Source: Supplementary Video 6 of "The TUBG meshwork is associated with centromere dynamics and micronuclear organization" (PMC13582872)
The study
The authors use live and fixed imaging of human cells to ask how TUBG, in and away from the centrosome, relates to centromeres in interphase nuclei and under stress.

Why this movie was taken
It belongs to a set comparing TUBG changed at serine 131, a phosphorylation site. Here live U2OS (human osteosarcoma) cells stably express TUBG shRNA, to lower endogenous TUBG, shRNA-resistant TUBG-GFP and mCherry-CENP-A, and are transiently transfected with TUBG-GFP Ser131Asp, which mimics phosphorylation. Other movies use this mutant or the non-phosphorylatable Ser131Ala. Green is TUBG-GFP; magenta is mCherry-CENP-A, a centromere marker. Cells are in 5 µM cisplatin (DNA-damaging) during filming. Confocal maximum projections of z-stacks (planes 1 µm apart), stated as one every 2.5 min; 121 frames. The view appears to be a single magnified region; no clock or scale bar is visible in the two frames seen.

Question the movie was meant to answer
How is phospho-mimetic TUBG distributed over time, and how does this relate, if at all, to the position and movement of centromeres?

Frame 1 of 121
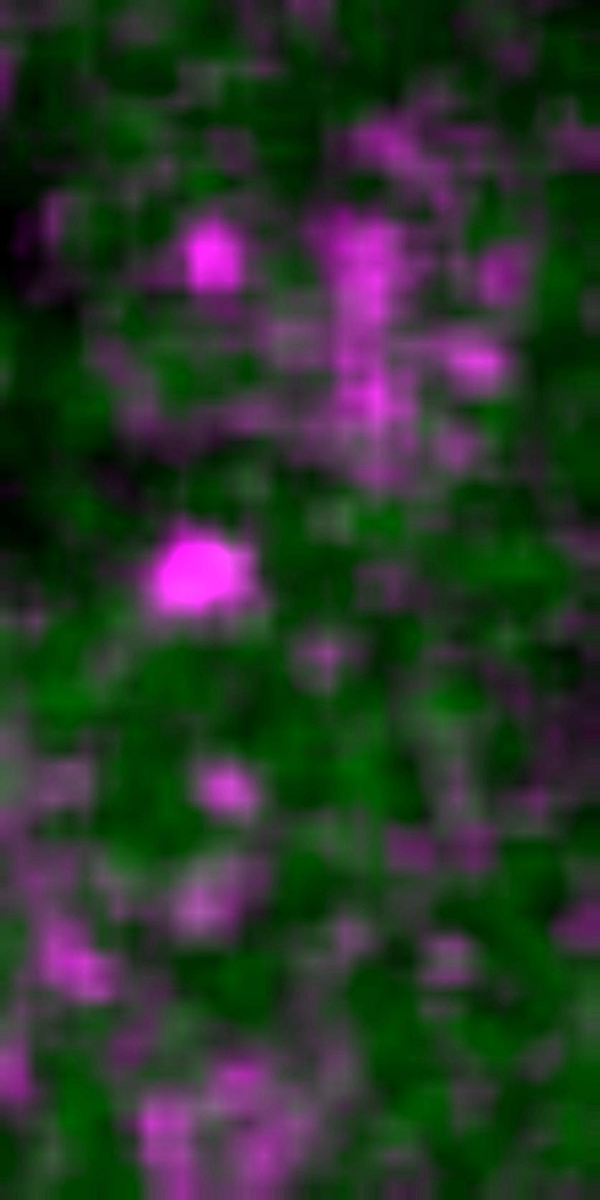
Centromeres in this U2OS cell are marked by CENP-A, the histone H3 variant that replaces H3 in centromeric nucleosomes and provides the foundation for kinetochores. In interphase, centromeres normally make small, constrained movements with the surrounding chromatin. TUBG is best known for nucleating microtubules in ring complexes at the centrosome, but other work also finds it in the nucleus. SadB kinases phosphorylate it at Ser131, which is linked to centrosome duplication and is reported to favour TUBG assembly at the nascent centriole while restraining centrosome formation elsewhere [PMC4118101]. The Asp substitution imitates that charge permanently, while cisplatin crosslinks DNA and stalls replication forks. The movie therefore asks whether phospho-mimetic TUBG gathers near centromeres, or moves with them, under damage.

At the start, CENP-A forms one dominant focus, several weaker ones and an elongated group, with no metaphase-like alignment, so the region probably lies within an interphase nucleus, although no nuclear edge is identifiable. The brightest focus may be several clustered centromeres, or centromeres overlapping in the projection. TUBG-GFP is patchy and dim throughout, with no centrosome-like spot and no clear enrichment on the brightest centromere; its patches mostly lie between and beside the foci. Because the resident TUBG also carries GFP, this signal cannot be assigned to the mutant alone, and proximity in a projection does not establish contact.

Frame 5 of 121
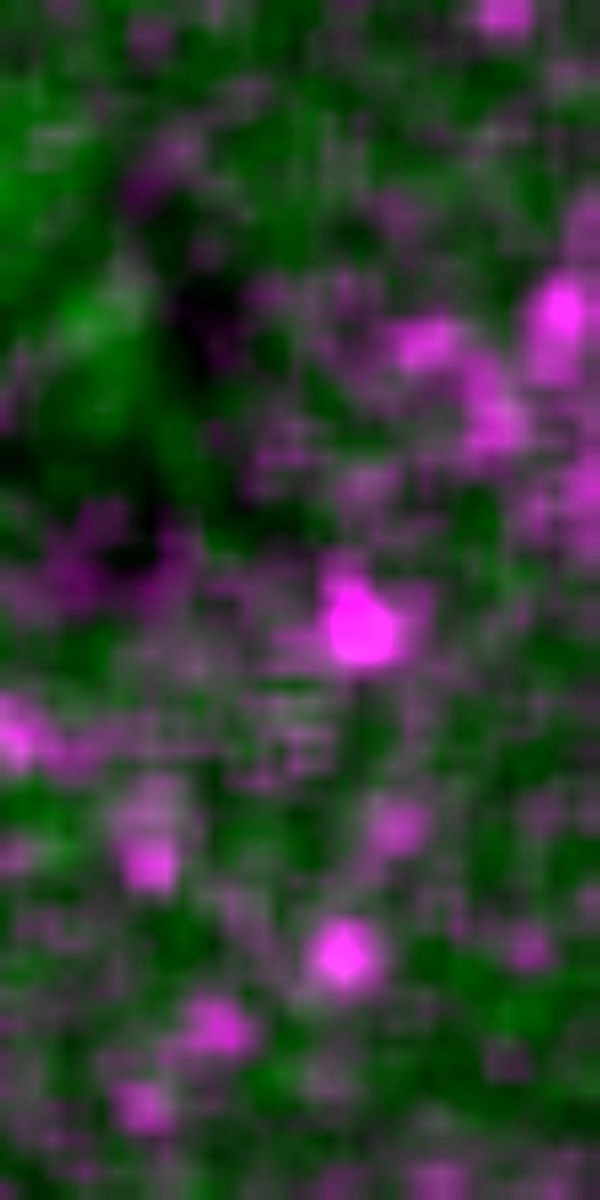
Over these 10 minutes, the nucleus or whole cell is probably shifting or turning and carrying its centromeres along. The brightest CENP-A focus advances sideways at every frame while wavering along the other axis, and the neighbouring centromere group and a gap poor in both markers move broadly the same way. Shared motion like this argues against one centromere being pulled through the chromatin. The wavering is probably not biological: a companion recording of the same mutant wavers in the same directions at the same steps, as stage vibration would, whereas the sideways travel has no such counterpart. What remains after subtracting both would be the centromere's own movement.

The dominant focus persists but ends smaller, with a small projection on one side, perhaps overlapping centromeres shifting relative to each other or a change in depth. Weaker foci change too much between frames to follow reliably.

TUBG-GFP stays patchy and does not build up on the moving centromere. Its stronger patch now lies beyond the marker-poor gap, possibly cytoplasm across a nuclear border, but nothing here marks the envelope.

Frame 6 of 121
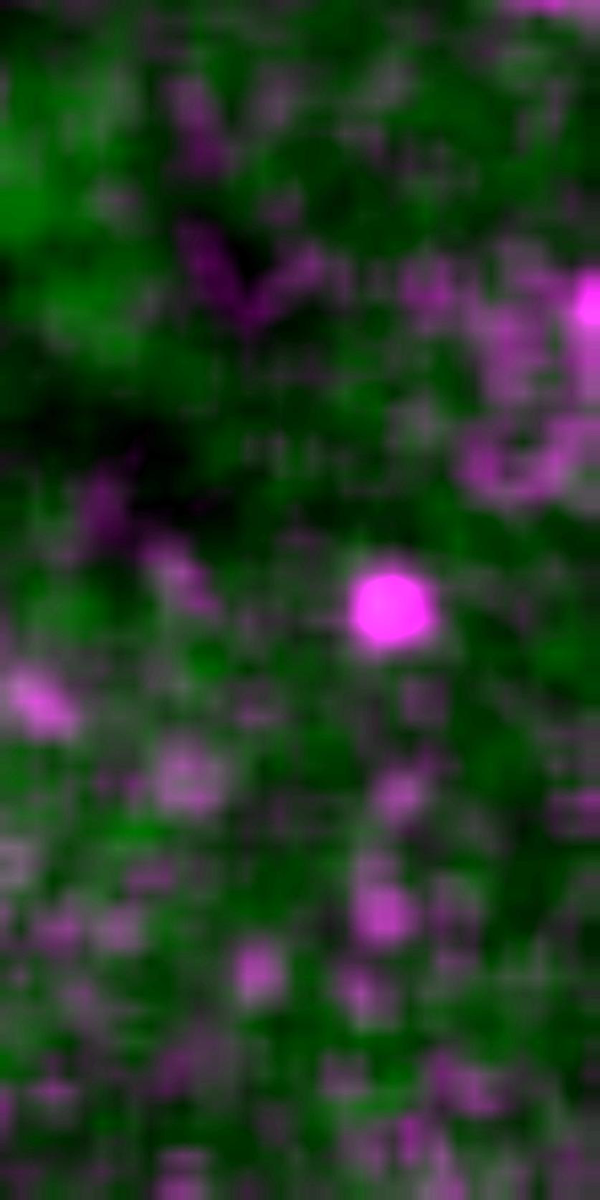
The centromeres keep travelling together over these 2.5 minutes, which supports movement of the whole nucleus or cell (or drift) rather than one chromosome being pulled on its own. The dominant CENP-A focus continues sideways in its earlier direction, and the focus at the edge beside it and a weaker focus on its other side appear to shift the same way. That weaker focus also seems to close slightly on the dominant one, but only by about 5% of their separation, which is little for so dim a spot, so it does not establish deformation or local chromatin movement.

The dominant focus is compact and round again, so its projection was transient and no lasting separation of centromeres is supported. The neighbouring group now looks like a dim arc, probably from changes in depth or overlap plus noise; CENP-A is normally too stable in chromatin to be lost this fast.

TUBG-GFP remains diffuse and patchy, without collecting on the dominant centromere, so this step shows no sign of TUBG accompanying its movement.

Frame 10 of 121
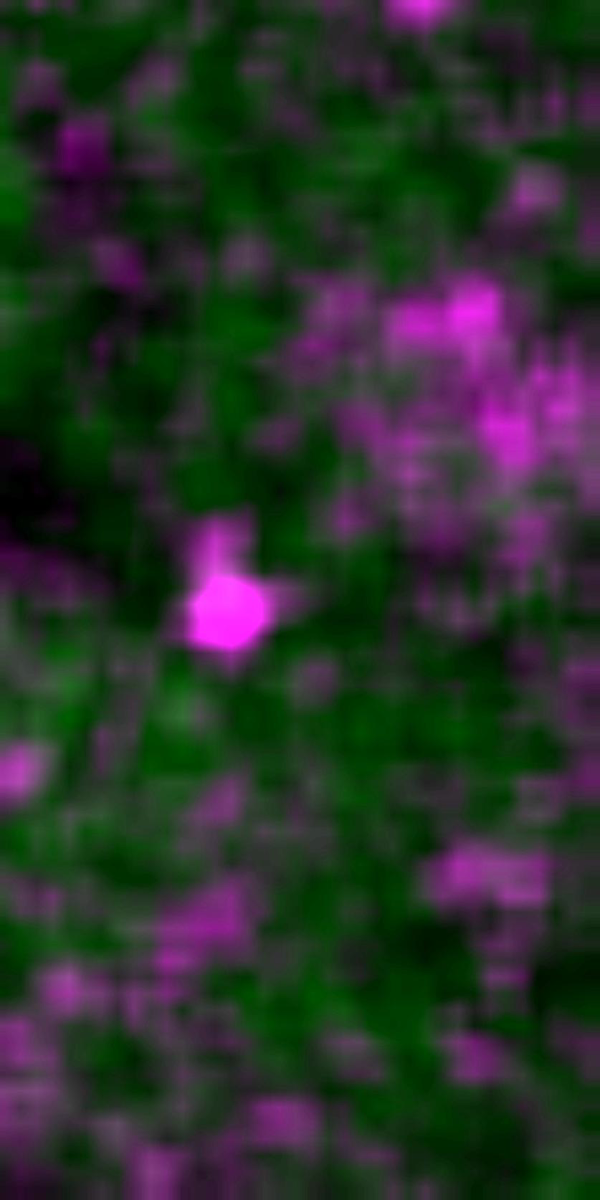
The dominant centromere and its surroundings still move as one unit, and the large reversal here is very unlikely to be chromosome movement. For two intervals the bright CENP-A focus continues in its earlier direction. Between frames 8 and 9 it jumps back several times farther than any earlier step, then resumes a smaller forward shift. The neighbouring centromere group and the marker-poor gap jump with it, and the spacing between group and dominant focus stays nearly the same. A stage or crop shift explains this best, although abrupt whole-cell movement cannot be excluded, so absolute position is a poor measure of centromere motility.

The neighbouring group is brighter once fully in view, consistent with its earlier dimness being optical or positional rather than CENP-A loss. The dominant focus again has a side projection, perhaps an overlapping centromere.

The stronger TUBG-GFP patch travels with the scene, then probably leaves the field at the jump. TUBG remains diffuse, without visible enrichment at the dominant centromere.

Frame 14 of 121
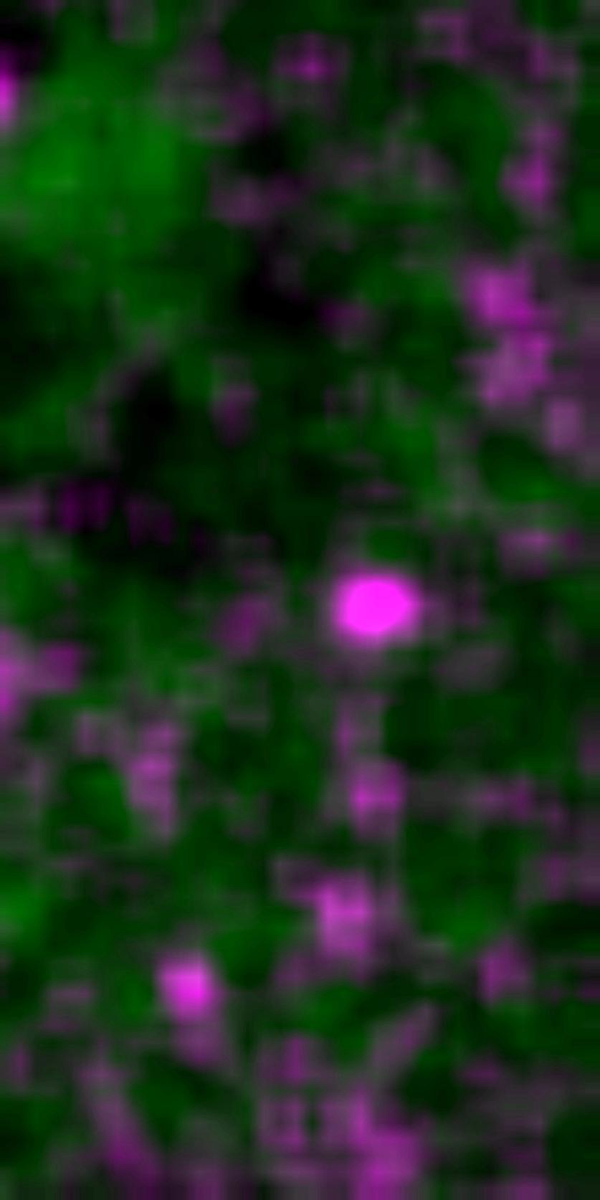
The centromeres hold an almost fixed arrangement while the whole scene resumes its sideways travel, as expected of interphase chromatin carried passively by a moving nucleus, cell or field. The dominant CENP-A focus advances at each 2.5-minute step, and two weaker foci on one side keep nearly the same spacing from it in frames 11, 12 and 14. They blur in frame 13 but reappear in place, so a change in focus or signal is likelier than lost centromeres. This steadier pattern weakens my earlier suggestion of deformation or local chromatin movement. The dominant focus also dims and recovers, and its side projection is gone by frame 11, so neither change supports centromere remodelling.

The stronger TUBG-GFP patch re-enters beyond the marker-poor gap, so it probably left view at the earlier jump rather than dispersing. It may be a TUBG-rich part of the cytoplasm, though the compartment is unmarked. It travels with the scene but remains well away from the dominant centromere, where TUBG still shows no clear enrichment.

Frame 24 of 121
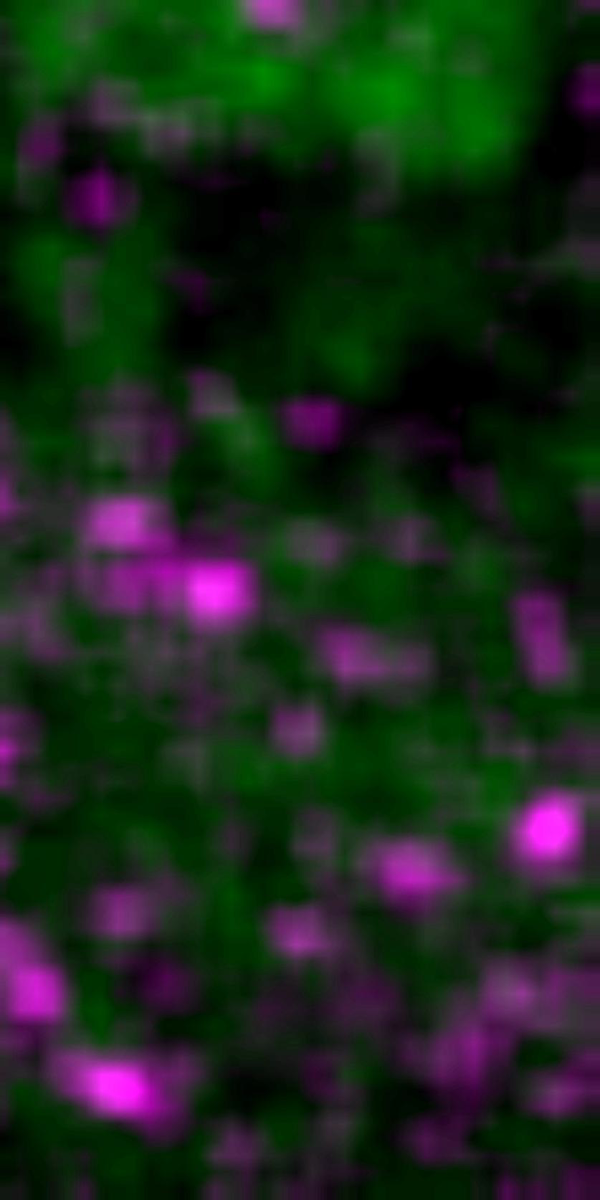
The centromeres are still carried together through the field, but not all equally fast, which suggests the nucleus is turning, tilting or deforming as well as drifting. From frame 16 to 22, the dominant CENP-A focus and the group entering behind it advance clearly farther than matched foci deeper in the field. Uniform stage drift would not do this, so the idea of deformation I played down at frame 14 regains some support, though several matches are tentative.

The dominant centromere reaches the field edge at frame 22 and has probably left by frame 24. The bright focus now near that edge is better matched to a weaker centromere that had been travelling below it. Its brightening probably reflects depth or overlap, since CENP-A loading would not be expected to change this quickly.

The TUBG-rich patch also travels with the scene and more of it is now in view, separated from most centromeres by the marker-poor gap. Around the brightest centromeres, phospho-mimetic plus wild-type TUBG stays diffuse, without clear enrichment.

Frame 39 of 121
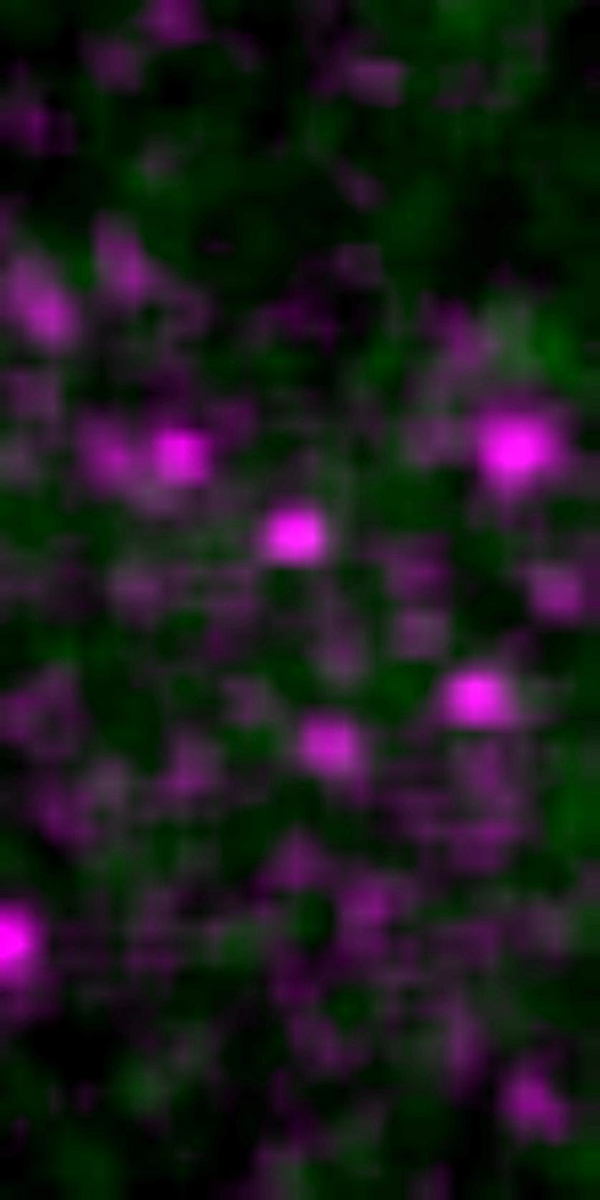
The centromeres reverse their shared travel, then move as a nearly rigid set, as expected if nucleus, cell or field shifts as a whole. Sideways motion stalls and wavers until about frame 31. From then to frame 39, four or five matched CENP-A foci run back the other way and also toward the TUBG-rich area, by similar distances. This phase shows less of the differential motion suggested at frame 24, though small differences remain.

The bright centromere now just below the left-hand pair is probably not new: a focus at its expected position is seen at frame 31, fades through frames 34 and 37, then returns. Changing depth or overlap explains this better than CENP-A loss and reloading. The large focus on the opposite side entered across the field edge by frame 34.

The TUBG-rich patch slides out of view with the scene, so its disappearance is not evidence of dispersal. TUBG among the centromeres also looks dimmer, perhaps from bleaching or focus, and shows no lasting enrichment at them.

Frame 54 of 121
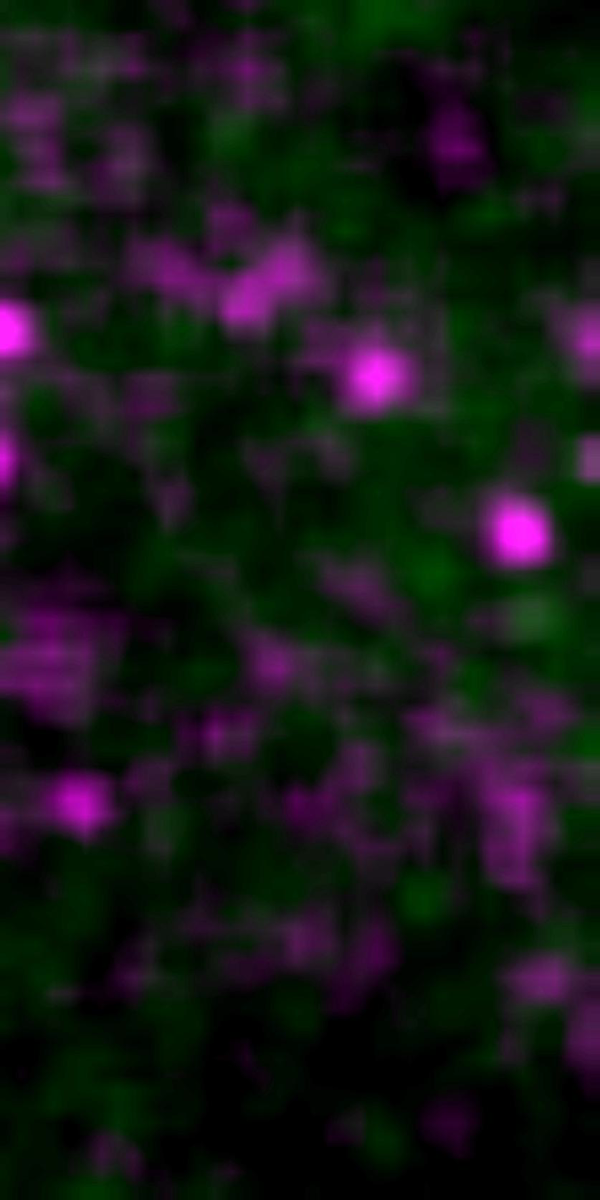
The centromeres still travel mostly as a set, but two now shift measurably against their neighbours, so passive carriage is not the whole story. From frame 39 to about 48, matched CENP-A foci all move up, away from the lower edge, where a centromere-poor zone opens. Travel also turns sideways, and by frame 54 it has reversed downward. Such turns suit a shifting nucleus, cell or field better than directed chromosome transport.

Through frame 49, the central focus and the pair beside it keep nearly the same spacing. The bright focus below them lags sideways, closing on the central focus by about a fifth, then partly regains its position by frame 51, while the large focus opposite drifts slightly outward, by about a tenth. One spacing shrinks as another grows, and the pair has not turned, so in-plane rotation does not explain it; local deformation, tilt or constrained chromatin movement is more likely. The large focus has probably left the field by frame 51, when another bright centromere enters at the opposite edge, and the pair's merging into a dim streak probably reflects depth or overlap.

TUBG-GFP stays dim and patchy, with no visible enrichment on the lagging centromere.

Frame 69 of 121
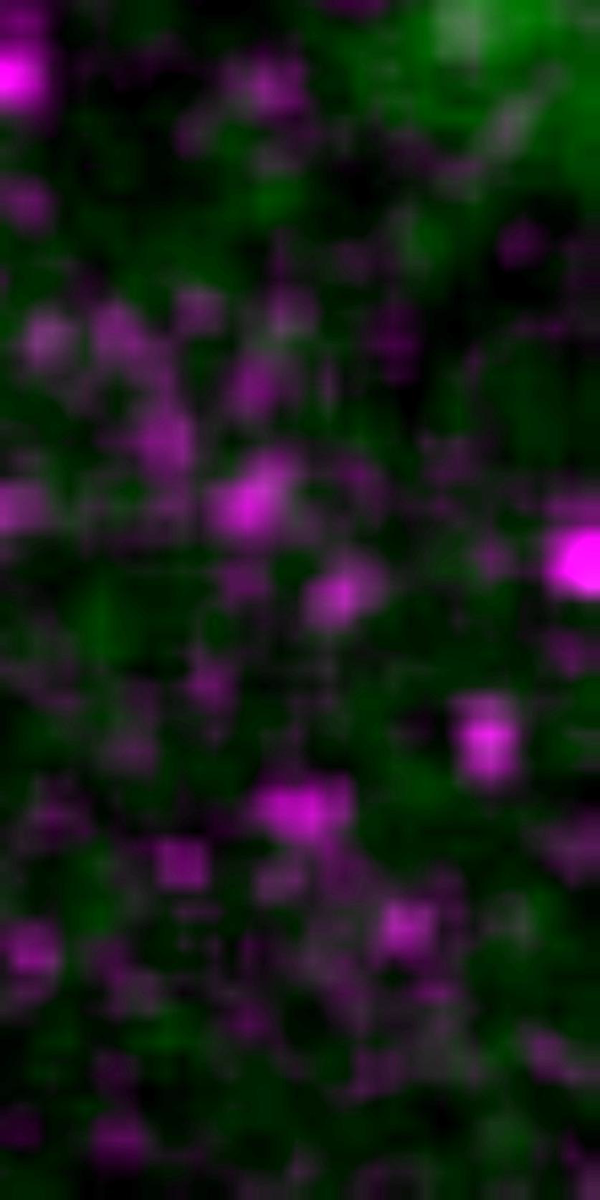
The centromeres again behave as a linked set, as expected if chromatin is carried by a shifting nucleus, cell or field. From frame 54 to 69, the central CENP-A focus, its upper neighbour and the bright focus below it travel downward in uneven steps, wavering sideways but keeping nearly the same spacing. A fourth focus, followable from frame 57, keeps close to its place too. The lower bright focus therefore does not continue the lag noted earlier, which fits local, constrained motion or tilt better than sustained transport. Several foci dim at frame 57 and recover by frame 59, consistent with changing focus.

The centromere-poor zone slides out below while the TUBG-rich area re-enters from above by frame 64, showing that it had probably persisted out of view. It contains a few pale spots with both signals by frame 69, but overlap in the projection or noise could produce these, so they are weak evidence of TUBG at centromeres. Among the tracked centromeres, TUBG stays diffuse, without lasting enrichment.

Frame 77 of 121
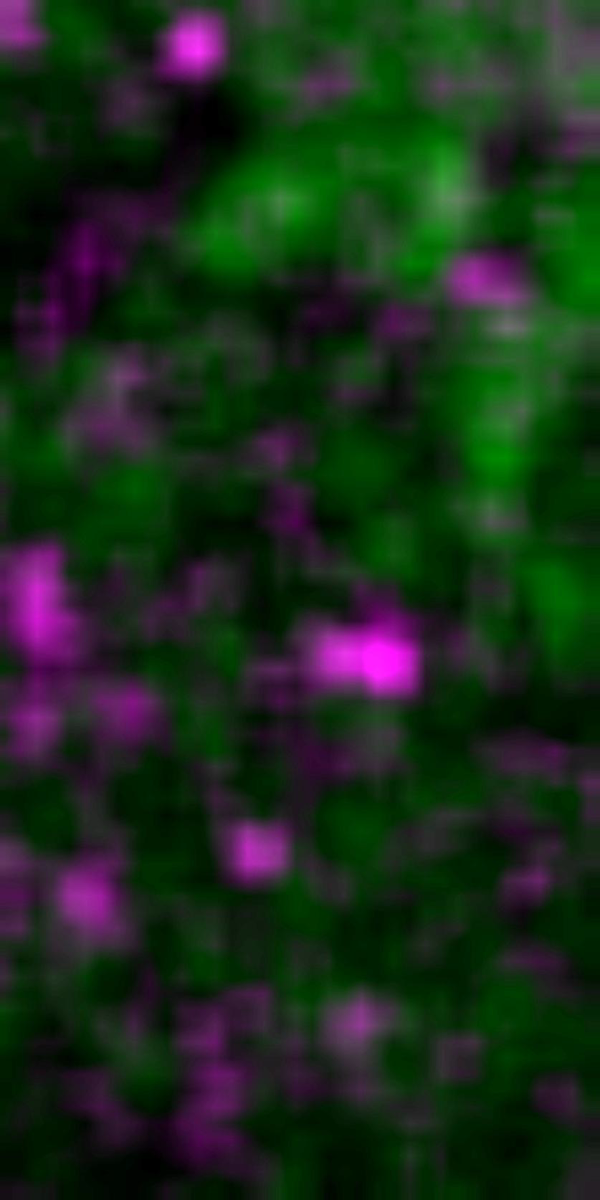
The centromeres are again carried as a linked set, now sideways away from the TUBG-rich area and unevenly downward, as expected of chromatin riding with a shifting nucleus, cell or field. The large CENP-A focus at the edge, possibly the one lost from view by frame 51, keeps roughly its spacing from the central focus and the one below it. The lower-left focus ends slightly higher relative to its neighbours, a small residual that tilt, deformation or constrained chromatin motion could explain. The large focus looks double at frame 77, but one frame cannot show that centromeres separated.

The TUBG-rich area travels the same way, bringing more of it into view along the upper and outer sides of the centromere set. That arrangement suits perinuclear cytoplasm, but a CENP-A-positive spot beside it at frames 76 and 77 leaves the compartment uncertain. TUBG shows no lasting enrichment on the tracked centromeres, so nothing suggests that phospho-mimetic TUBG moves with them specifically.

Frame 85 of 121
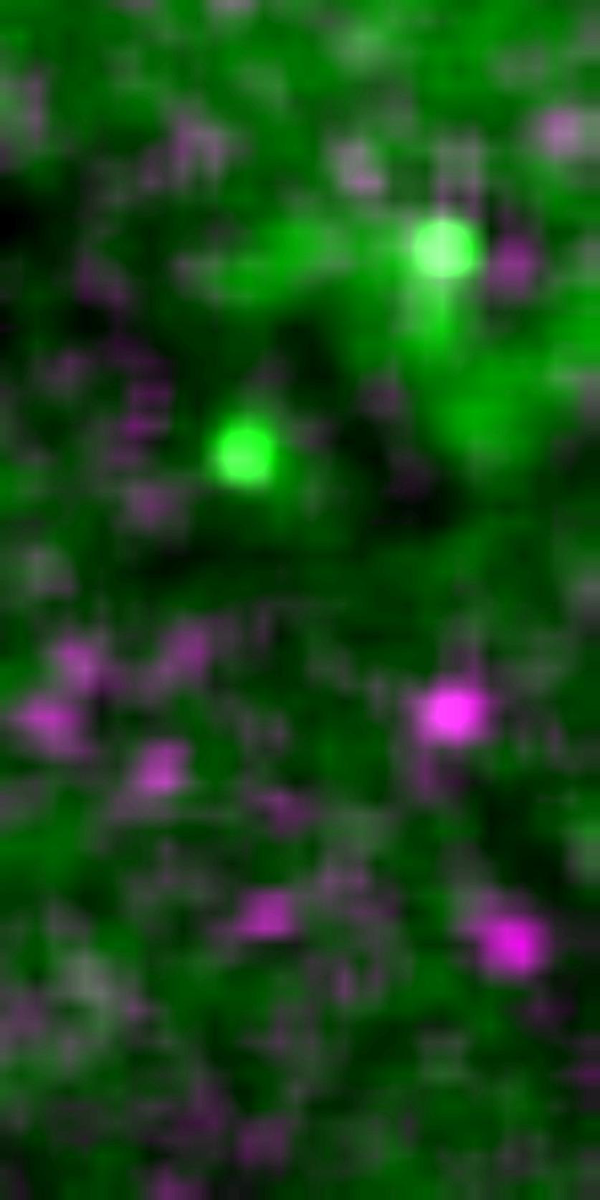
TUBG now gathers into compact, round foci, at a time when the diffuse TUBG-GFP around them is also rising by about half. The first focus appears faintly in the TUBG-rich area at frame 78, is bright by frame 80 and keeps enlarging for much of the interval, as expected of a focus still recruiting TUBG, although movement into the imaged depth could also contribute. A centrosome would look similar. In a companion recording of the same mutant in cisplatin, however, dozens of such foci form across the cytoplasm over the same hours, far more than the centrosomes of one cell, so assembly of phospho-mimetic TUBG or TUBG-GFP aggregates is the likelier reading. A TUBG-rich area lies there in cytoplasm against and between nuclear lobes, which strengthens the perinuclear reading here.

A second focus is faint at frame 82 and clear at frame 83 on the far side of the first. At frame 84 it is gone and one lies between the first and the dominant centromere, about a third of the field away, then moves back toward the first by frame 85 while that centromere barely shifts. If these are one body it is very mobile, but the link is uncertain.

The dominant centromere is single again by frame 78, so no separation occurred. It drifts sideways without tracking either focus; the first focus's pale core at frame 85 may be projection overlap with CENP-A signal.

